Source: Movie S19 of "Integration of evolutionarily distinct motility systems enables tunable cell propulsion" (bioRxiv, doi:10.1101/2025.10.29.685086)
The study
The authors film and track single cells of this rod-shaped bacterium, which has two motility systems: gliding (A), driven by Agl-Glt motor complexes that attach to the surface through the adhesin CglB, and twitching (S), driven by type IV pili at the leading pole. They vary extracellular calcium and compare mutants.

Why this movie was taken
It shows a mutant without CglB (label: A-S+, ΔcglB AglZ-YFP), which keeps the gliding motor and pili. The grey signal is AglZ-YFP, a cytoplasmic part of the gliding machinery, imaged by TIRF near the surface; clusters that stay fixed on the substrate mark adhesion sites. Six panels: 0, 0.4, 0.7 mM CaCl₂ (top), 0.9, 2, 4 mM (bottom), probably in a chitosan-coated microfluidic chamber. Pili are not shown. Each panel has its own clock, 0 to 996 s (0 mM panel: 900 s at the end); about 4 s per frame judging by the clocks. No scale bar. Not stated: whether panels show the same field.

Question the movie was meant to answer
Without CglB, how do AglZ-YFP clusters behave relative to the cell and the surface, at each calcium level?

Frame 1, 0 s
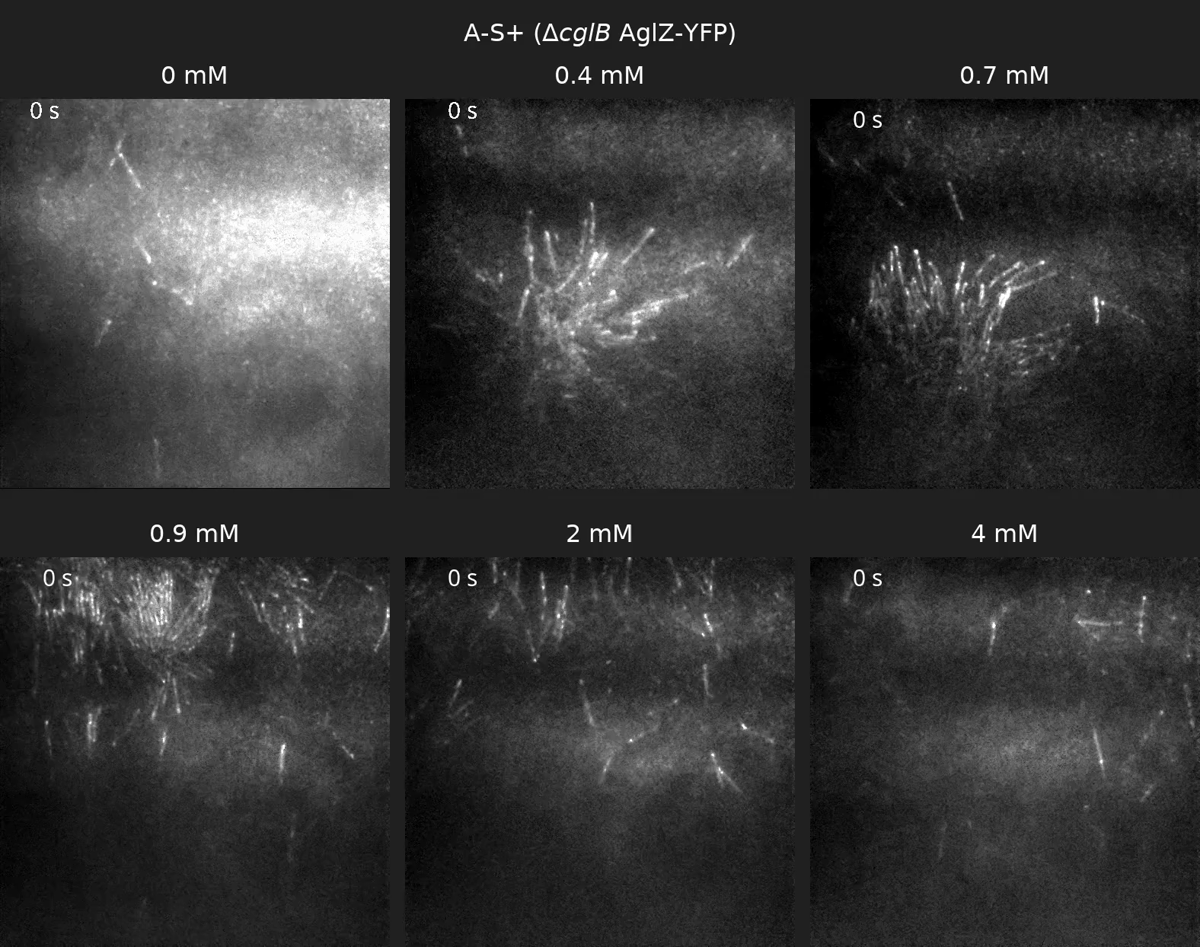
Each rod here is a Myxococcus xanthus cell that still builds the gliding motor but lacks CglB, the outer-membrane adhesin that grips the substrate. In wild-type cells, Agl-Glt complexes assemble at the leading pole with AglZ on the cytoplasmic side. The proton-driven motor pushes them rearward, and once they are anchored through CglB they stay fixed on the surface while the cell advances past them. Without that anchor, the motor should lose its traction, leaving type IV pili, which extend and retract from the leading pole, as the likely source of active movement. The test is whether AglZ clusters still hold a fixed place on the substrate, travel with the cell or run along it, and whether calcium changes this.

At the start, AglZ-YFP is already concentrated at many cell ends and in spots along some bodies, including the few cells at 0 mM, so cluster formation does not require CglB. A single frame cannot show whether any cluster is anchored. Cells fan out in crowded groups at 0.4 and 0.7 mM, pack together beside scattered cells at 0.9 mM, and are mostly separate at 2 and 4 mM. These differences may reflect the field chosen as much as calcium. Bright haze at 0 mM makes weak clusters there harder to judge.

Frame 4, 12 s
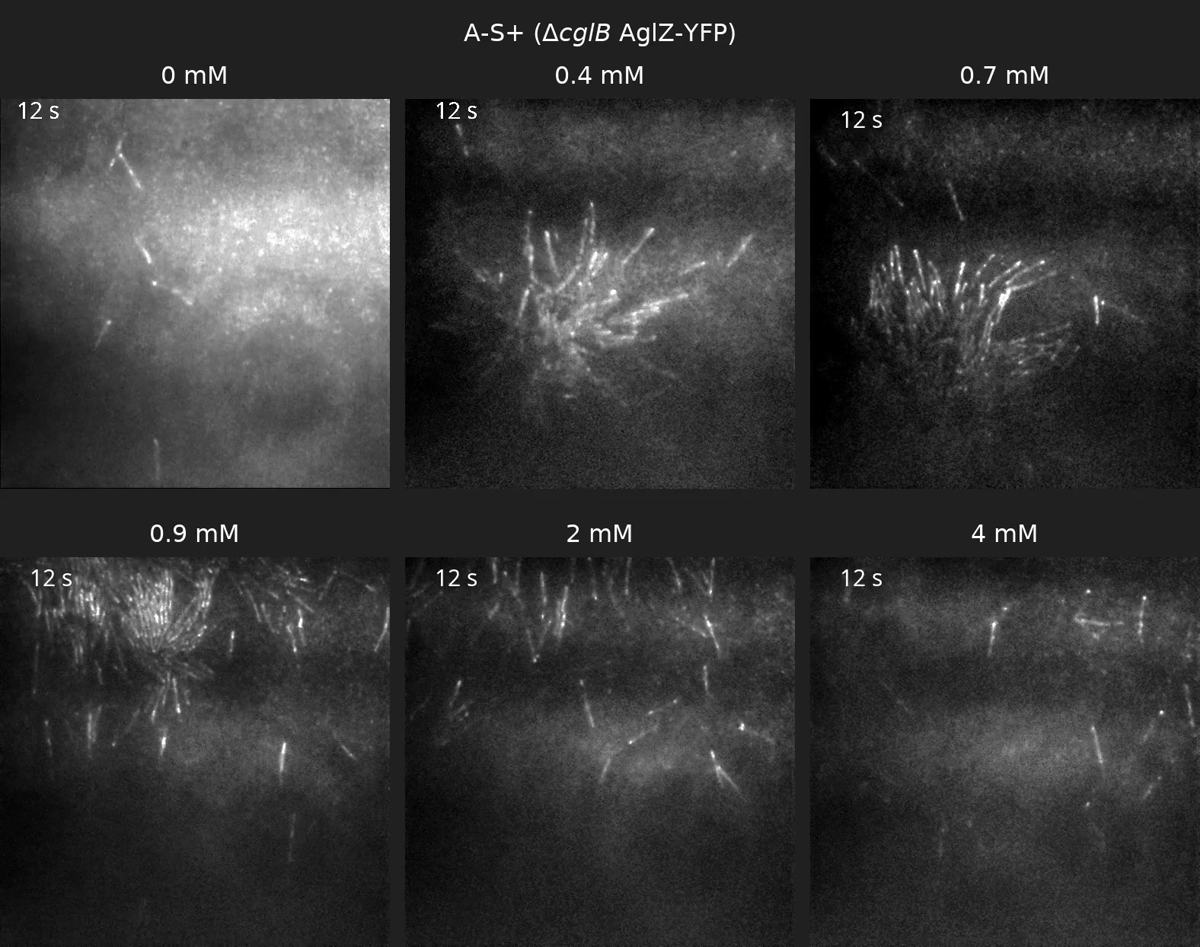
Most of these cells have not visibly travelled yet, so AglZ-YFP at their ends and along their bodies keeps its place relative to both the cell and the substrate. That is not evidence of adhesion: a cluster counts as anchored only if it stays put while its own cell slides past. Twelve seconds is also a short test. Wild-type *M. xanthus* glides at a few micrometres per minute, so even an active cell would cover only a small part of its length.

The polar signal persists across the calcium series, including the few cells at 0 mM, which suggests that AglZ stays concentrated at the pole for at least several seconds without CglB. The crowded groups at 0.4, 0.7 and 0.9 mM largely keep their arrangement, so pilus retraction has not produced any large displacement there. At 0 mM the haze dims, probably through photobleaching, so clearer clusters there need not mean more AglZ recruitment.

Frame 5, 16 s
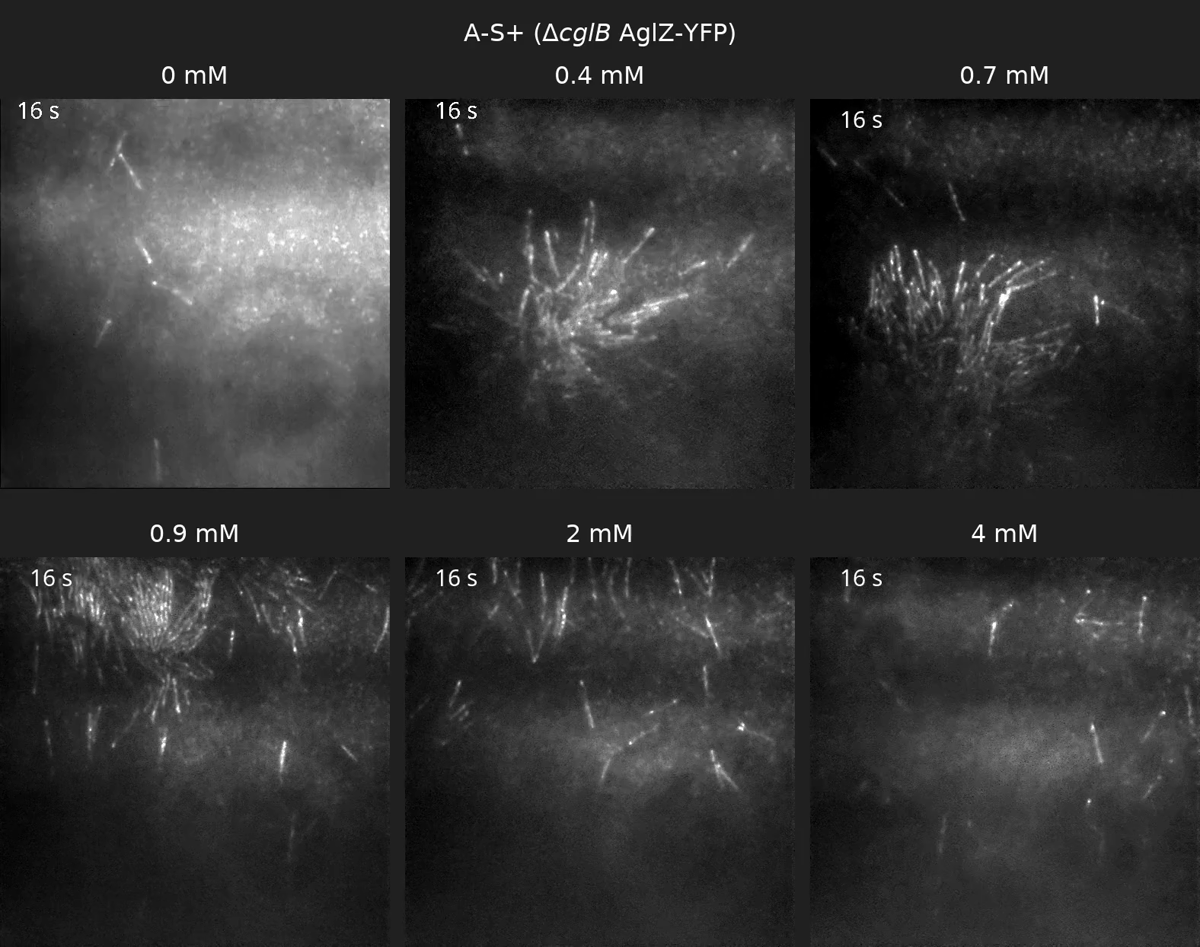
Over these four seconds the cells neither advance nor turn by a visible amount, and AglZ-YFP keeps its distribution. At 0 mM, the polar spots and the cell bodies carrying them hold the same positions, and the groups and scattered cells at higher calcium also keep their arrangement.

With both cell and cluster still, anchored and unanchored complexes would look alike, so the mutant's traction remains untested. A motor running without grip could in principle carry complexes along a stationary cell, but I see no clear spot travelling along a body here; small brightness changes within cells are no larger than frame-to-frame flicker. Resting cells do not show that pili are inactive either, since twitching is typically intermittent and a pilus must extend, attach and retract before it pulls the cell.

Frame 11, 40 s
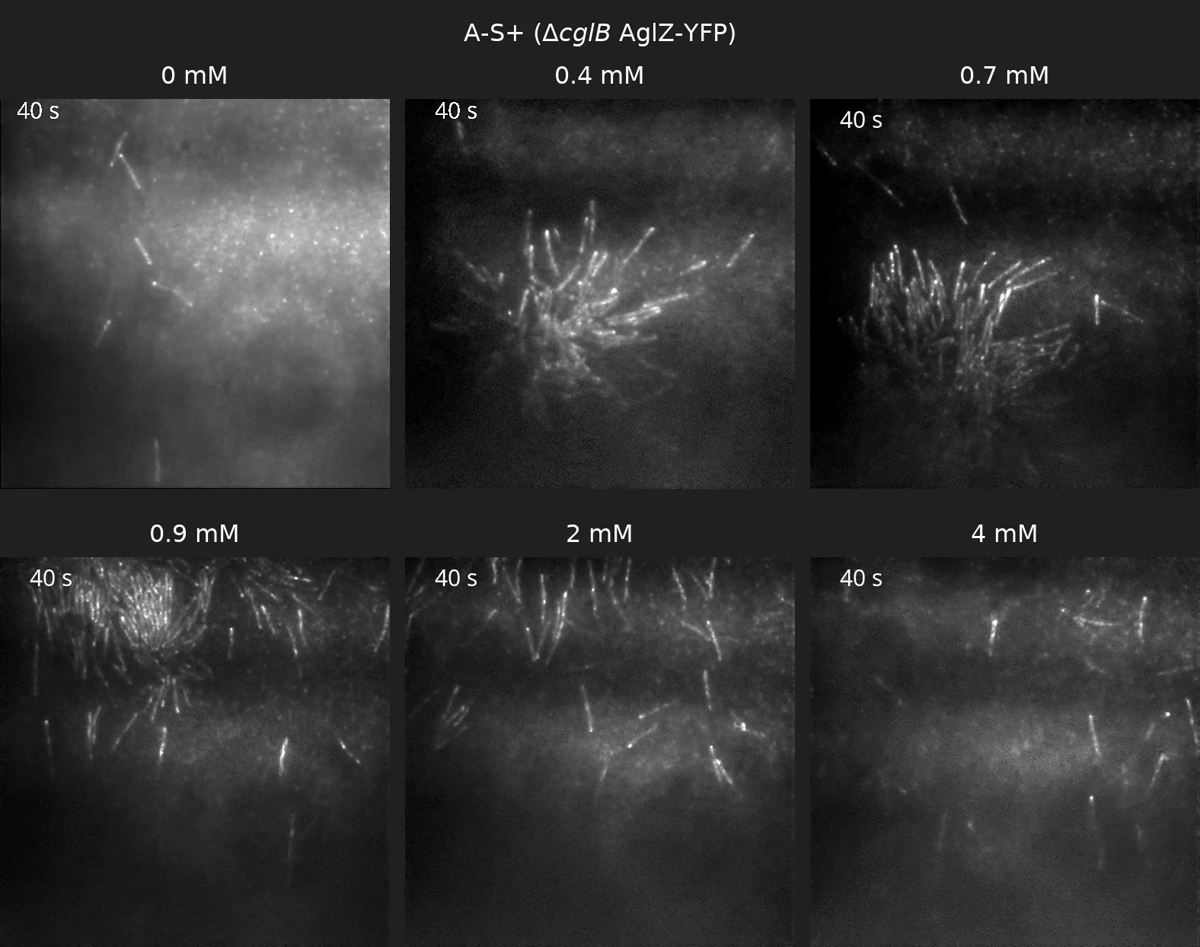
Some cells at 2 and 4 mM are now shifting and pivoting, so losing CglB does not leave every cell immobile. At 2 mM, two cells whose ends meet in a V stay joined while a rod beside them slides a little along its length. At 4 mM, an isolated rod advances along its axis by a small part of its length with AglZ-YFP at the advancing tip, so that cluster goes with the pole rather than remaining at its old place on the substrate. That fits an unanchored polar cluster, but the step is too short to test the clusters along the bodies. Another rod comes into view near the edge of that field.

Pilus retraction probably causes these small moves, although pushing by neighbours, flow or a swing about a loosely attached end could do the same. The cells at 0 mM keep their places, and the groups at 0.4, 0.7 and 0.9 mM mostly hold their layout with minor rearrangement. With so few moving cells, this contrast only hints at a calcium effect on surface attachment or pili.

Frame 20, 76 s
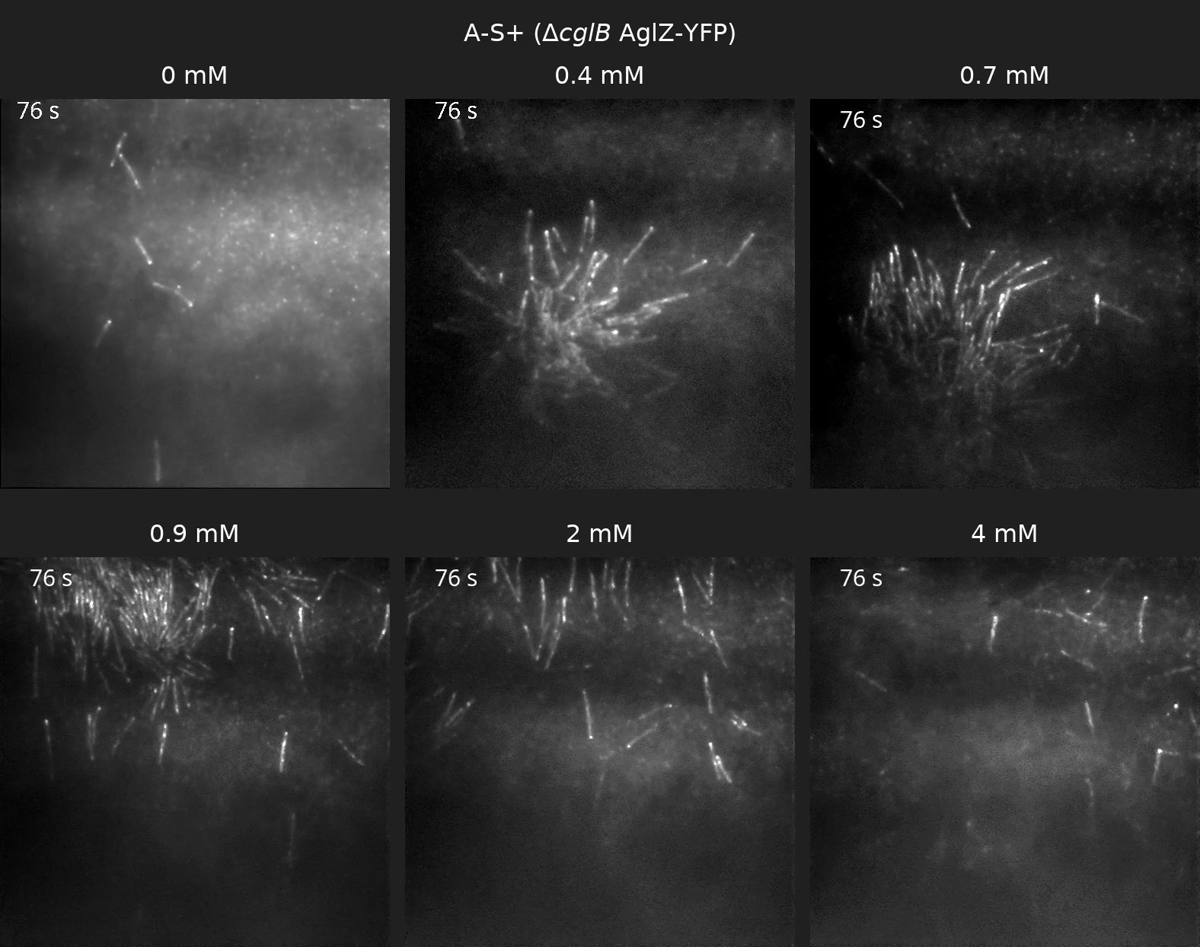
In resting cells at 0 mM, AglZ clusters are moving although the bodies are not, which is what a gliding motor without grip should do. In one straight cell a cluster near the brighter pole runs to mid-body between about 48 and 64 s while the cell keeps its place, so this cluster is fixed neither to the cell nor to the substrate. The curved cell also changes polarity: AglZ-YFP at one end fades at about 64 s while the other end brightens. In *M. xanthus*, clusters disperse and reassemble from the new leading pole at reversal (PMC2907295), so the switching machinery probably works without CglB or travel.

At 4 mM, one isolated cell creeps bright pole first for about a third of its length, carrying its polar spot along. Pulling by type IV pili at that pole would fit the steady advance. By the end it looks dimmer and shorter; because TIRF reports only fluorescence close to the surface, its rear has probably tilted away.

At 2 mM, movement is modest, and the crowded groups at 0.4–0.9 mM mostly rearrange locally.

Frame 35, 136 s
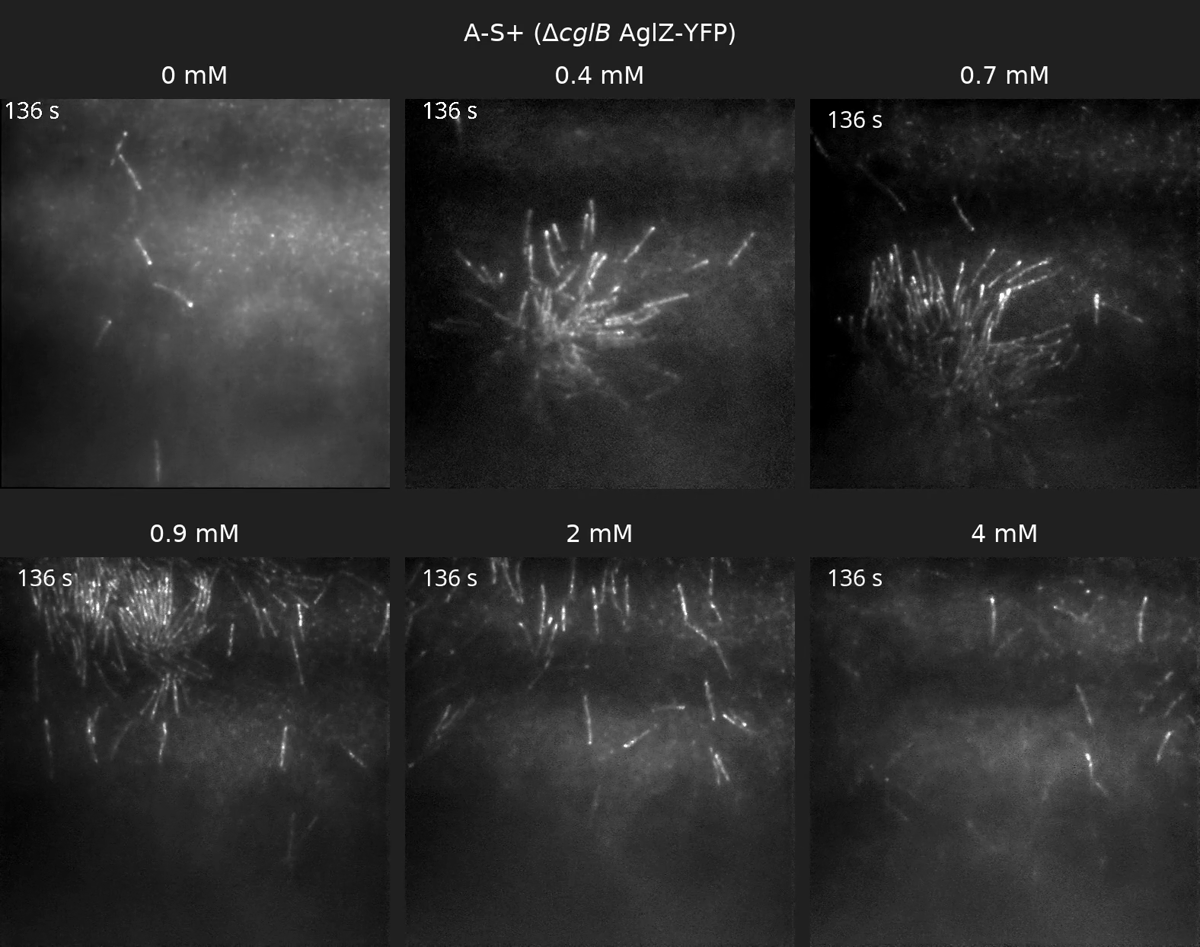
Resting cells at 0 mM keep redistributing AglZ-YFP. In the upper pair, one cell loses the spot at its lower end while its upper end brightens, crossing over at about 116 s without any movement of the body. That is probably a polarity switch in a cell making no progress. Clusters continue to run along the body of the straight cell below it, away from its brighter pole, so they are not holding a place on the substrate.

Some cells at 2 and 4 mM keep repositioning. At 2 mM, the V-shaped pair breaks up between 108 and 136 s and cells lower in the field shift apart. At 4 mM, one bright rod away from the angled group starts a slow, steady creep along its own axis, which fits pilus pulling. The angled group thins, some cells fade and others appear, including one with a strong AglZ-YFP pole close to a neighbour's end. Such turnover suggests loose attachment, with cells tilting out of the TIRF layer or landing in it as well as travelling.

The fans at 0.4 and 0.7 mM and the dense group at 0.9 mM mostly keep their layout, so motility is patchy rather than absent.

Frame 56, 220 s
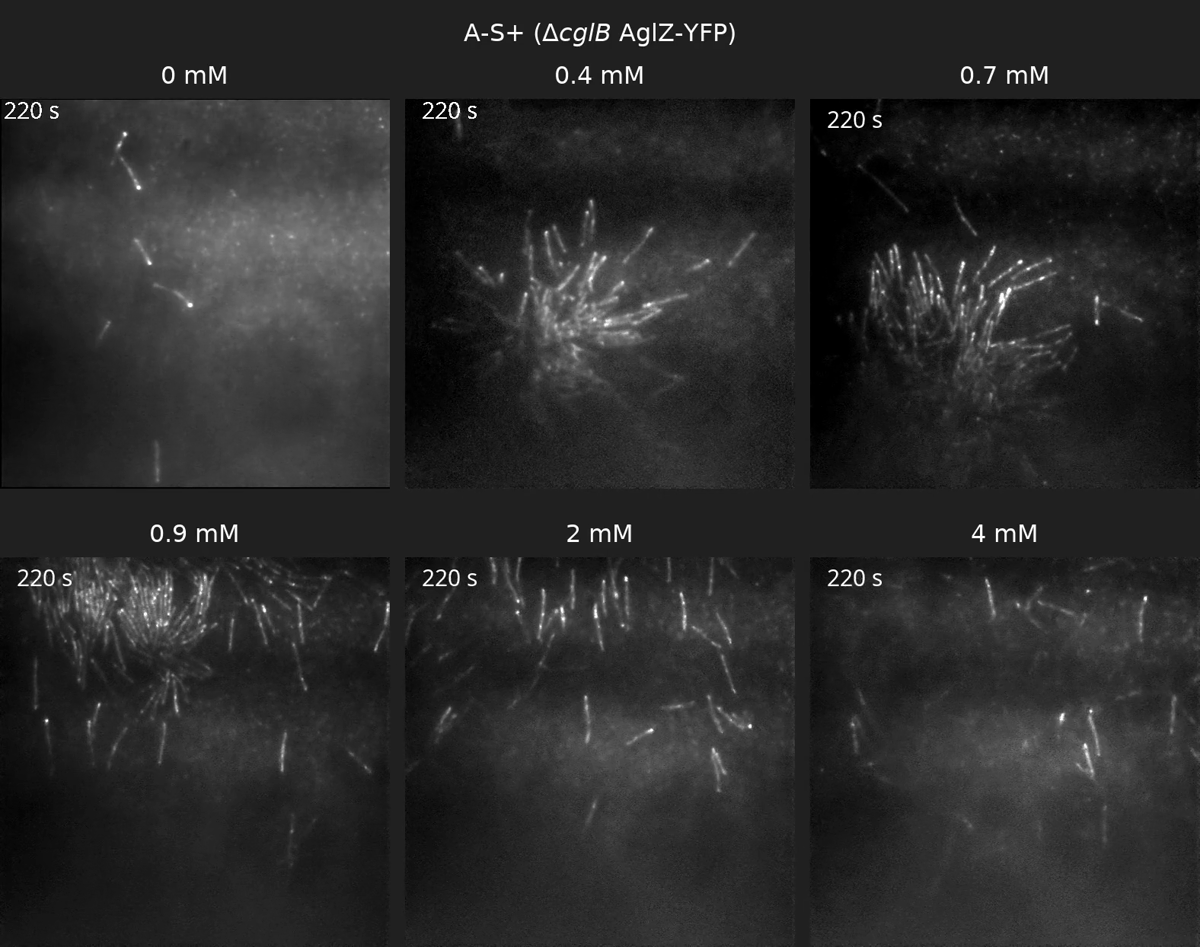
AglZ changes poles in a second member of the upper pair at 0 mM, while the bodies stay where they are. Its lower end overtakes its upper end at about 136 s and keeps brightening, and the upper spot fades to little by 180 s. Its neighbour strengthens the upper pole it has just gained. In *M. xanthus*, the GTPase MglA recruits AglZ to the leading pole, so this polarity system probably works without CglB-mediated traction.

In the straight cell below them, a cluster runs from near the brighter pole to the far end between about 128 and 192 s. A body that does not move while its cluster does shows that this cluster is not anchored; a motor running without grip is the likely cause.

At 4 mM, the bright rod away from the main group creeps on by about half its length along its axis, so some displacement is true travel. New rods appear on the opposite side of the field partway through and remain, which fits landing or tilting into the TIRF layer. The main group ends with three cells close together. At 2 mM, cells pivot or shift modestly, while the fans at 0.4 and 0.7 mM and the dense group at 0.9 mM largely persist.

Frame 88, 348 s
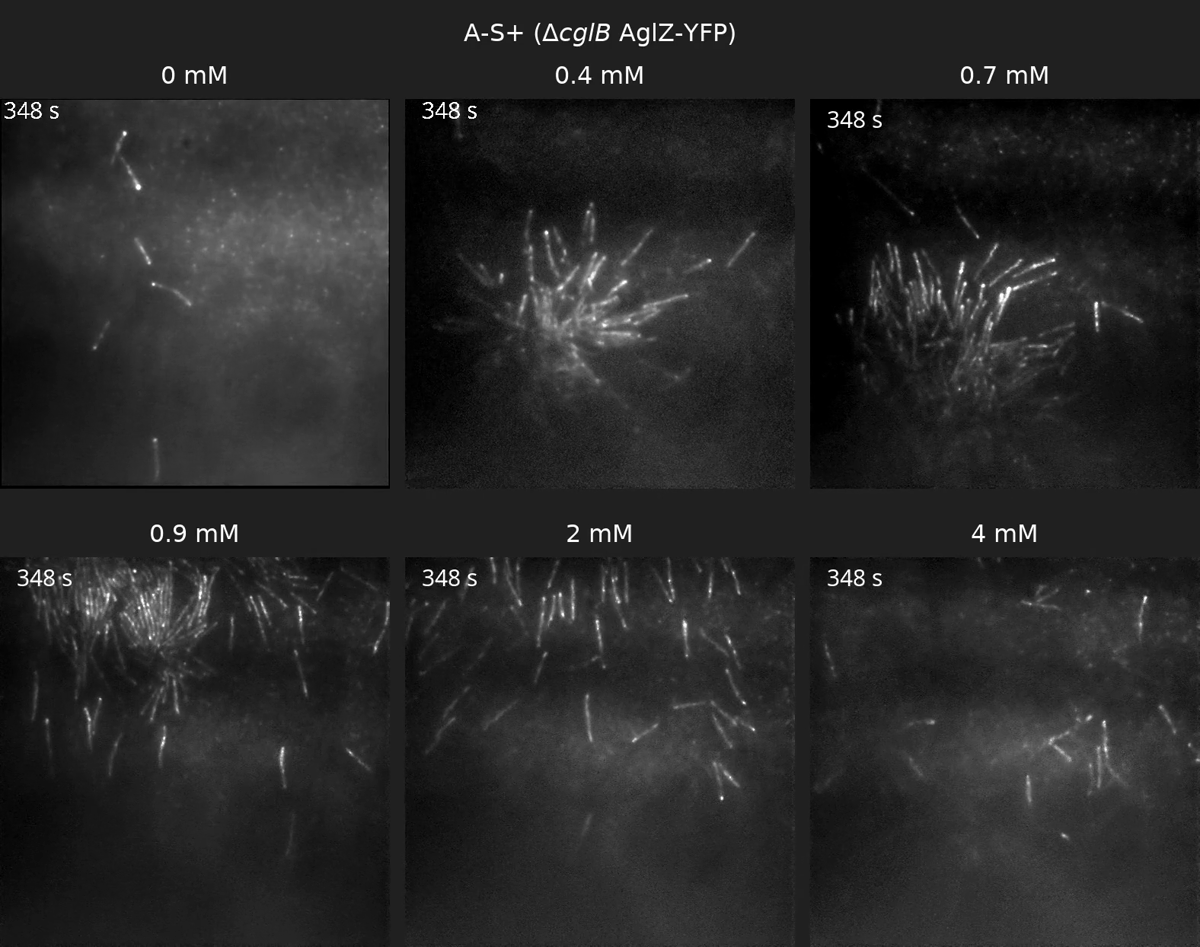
Two resting cells at 0 mM switch their AglZ-YFP polarity. The curved cell loses the bright spot at one end, mainly between 264 and 304 s, and builds a persistent one at the other. In the low, isolated cell the upper end fades as a new spot grows at the lower end, the two crossing at about 296 s. Frz signalling, which moves MglA to the opposite pole with AglZ following, probably drives this. No cluster is seen crossing the curved cell, so AlgZ there may disperse and reassemble rather than ride the motor. A third cell gains a polar spot near 304 s.

Elsewhere clusters do travel along resting bodies. At 0.7 and 0.9 mM, AglZ-YFP spots leave one end of nearly stationary cells and move toward the other, at a pace that would cover a body length in roughly two to four minutes. Low calcium therefore leaves the motor running, apparently without grip.

At 4 mM, the steadily creeping rod continues along its axis and passes out of view by about 320 s. The main group spreads into a new angled arrangement while cells appear and fade. Cells at 2 mM shift modestly, and the crowded groups largely hold.

